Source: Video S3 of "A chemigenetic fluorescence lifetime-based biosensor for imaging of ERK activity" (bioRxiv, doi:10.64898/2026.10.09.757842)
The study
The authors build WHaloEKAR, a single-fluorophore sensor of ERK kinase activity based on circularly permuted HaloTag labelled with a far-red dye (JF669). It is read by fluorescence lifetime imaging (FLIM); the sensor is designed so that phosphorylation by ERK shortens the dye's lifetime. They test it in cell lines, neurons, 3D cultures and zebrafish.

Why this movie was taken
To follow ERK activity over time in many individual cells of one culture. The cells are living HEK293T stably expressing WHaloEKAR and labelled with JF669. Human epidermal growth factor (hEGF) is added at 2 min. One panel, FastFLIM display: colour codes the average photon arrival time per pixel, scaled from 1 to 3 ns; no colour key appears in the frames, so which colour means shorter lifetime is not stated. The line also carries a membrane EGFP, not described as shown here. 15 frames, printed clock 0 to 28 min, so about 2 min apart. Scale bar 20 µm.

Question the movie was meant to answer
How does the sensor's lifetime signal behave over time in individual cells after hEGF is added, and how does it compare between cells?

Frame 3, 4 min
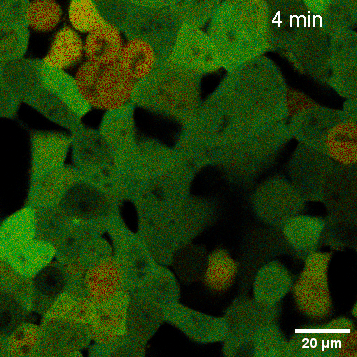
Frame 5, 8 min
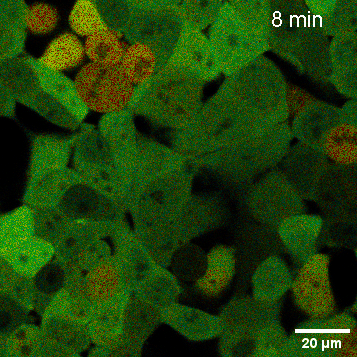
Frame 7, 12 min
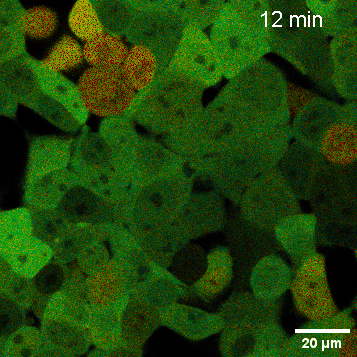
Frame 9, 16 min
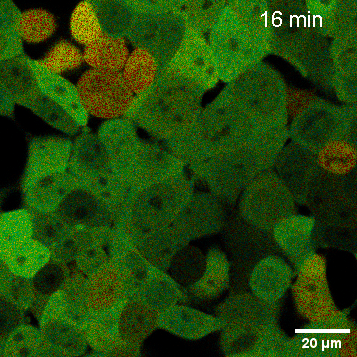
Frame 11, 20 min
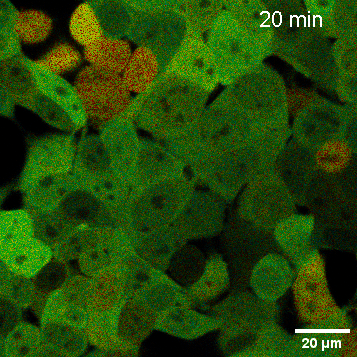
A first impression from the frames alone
A cell passes through metaphase, anaphase and cytokinesis in hEGF without any sensor response. Seen: a plate-like sensor-poor bar, then separated bands by 20-22 min, a waist at 24 min and two joined daughters by 28 min, all at holdout arrival times while touching neighbours respond. Because baseline arrival time is retained, sensor level does not obviously explain it. Known from other work: CDK1 can inhibit EGF-driven ERK activation. Inference: mitotic ERK silencing may be read live at single-cell level by lifetime. A competing idea is that mitotic kinases or phosphatases act directly on the sensor, hiding real ERK activity.

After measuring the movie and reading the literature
Dividing cell ignores growth factor, as paper reports
A cell that divides while bathed in growth factor shows no ERK sensor response although the cells touching it do; the paper states and pictures this same cluster and cites earlier work for it.

What cannot be tested comes first. The movie has no phospho-ERK stain, DNA marker, CDK1 inhibitor or mutant sensor in mitotic cells, so it shows a silent sensor, not the cause of the silence.

The silence itself is real. The largest cell of the upper cluster carries a plate-like, sensor-poor bar in frames 2-5, loses it from the focal plane, shows two bands at 22 min and is two daughters by 24-28 min. Its approximate arrival time stays at 2.57-2.61 ns and its daughters' at 2.55-2.60, while touching neighbours, measured the same way, reach about 2.1-2.2. Counting every division I could recognise in this field, 3 of 3 are silent: this cell, a sister pair above it, and a metaphase cell at the right edge, far from the cluster.

It is already reported. The paper says that unresponsive cells in this movie were dividing and cites earlier work attributing this to Cdc2. Supplementary Fig. S5h prints the same cluster, captioned 'Unresponsive cells are dividing cells'. The withheld title names mitotic cells. The biology is older: a review states that EGF activates its receptor and Ras in mitosis but not Erk, and 'mitotic erasure' of Erk has been imaged in fish and fly embryos, supported by phospho-Erk staining, with daughters recovering in 5-45 min.

The measurements that go against a simple reading matter too. Six further regions with no visible division also keep long or intermediate lifetimes, among them a flat round cell and an elongated cell with nucleoli that reaches only 2.41 ns. Recent or coming division cannot be excluded for some of them, but in this field 'unresponsive' is not the same as 'visibly dividing'. Access to hEGF or receptor level may also differ.

The interpretation, ERK silence in mitosis, is likely but inferred. The rival, a mitotic effect on the sensor, stays open; it is less likely because direct Cdk1 phosphorylation of the ERK site should mimic a response (inference) and phospho-Erk loss is seen elsewhere. T7A and inhibitor controls are in HeLa cells and not staged. The other figures opened, 4, 5, 6 and S7, mark no mitotic cells, and S1 and S2 showed none in sampled frames.

What is left beyond the paper is one sister pair. It furrows as hEGF arrives, appears to rebuild nuclei by 24-28 min and remains at 2.57-2.64 ns. Active Cdk1 does not easily explain that, but slow daughter recovery is known. One pair is an anecdote; staged daughters with phospho-ERK staining would settle it.

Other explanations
1. Sensor blind in mitosis (phosphatase, or altered WW-domain or substrate): about 12%. For: no control on mitotic cells. Against: silence outlasts mitosis; phospho-Erk staining elsewhere shows the same loss; direct Cdk1 phosphorylation of the ERK site should shorten lifetime and mimic a response (inference). 
2. Poor hEGF access, low receptor, or rounding or position in general: about 12%. For: weak or absent response in round cells beside the cluster and in an elongated interphase-looking cell. Against: touching neighbours respond fully, and the right-edge metaphase cell lies far from the cluster. 
3. Display or focus artefact: under 3%. The plane shifts between frames 1 and 2 and the plate drifts out of it, but brightness is steady and the same code detects responders.

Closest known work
Nearest: the source preprint (opened): same cells, same claim, same cause. 
PMC8699227 (opened; review): EGF activates EGFR and Ras in mitosis but not Erk. It lists Gomez-Cambronero 1999, Dangi and Shapiro 2005 and Wee 2015, seen only as titles. Same stimulus and stage; differs, judging by titles and review text, in not being a live lifetime sensor. 
PMC7615346 (opened): live 'mitotic erasure' of Erk activity in zebrafish and Drosophila with a Cdk1-insensitive KTR, checked by phospho-Erk; daughters reactivate after 5-45 min. Same: live silence in mitosis and in new daughters. Differs: embryos, endogenous Fgf, loss of existing activity and not failure to respond to added EGF. 
PMC6315415 (abstract only): EGFR endocytosis in mitosis. 
Left as new: only the persistence in one HEK293T sister pair.

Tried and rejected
Brightness as the cause. Focus shift (present between frames 1 and 2, but the cell-body reading is unaffected). Mitotic cells in S1 and S2: none obvious in sampled frames. Searches did not return the Dangi and Shapiro paper. The claim that all non-responders are dividing: not upheld by the mask and crops. The upper ring-like cells are the sisters of a second division.

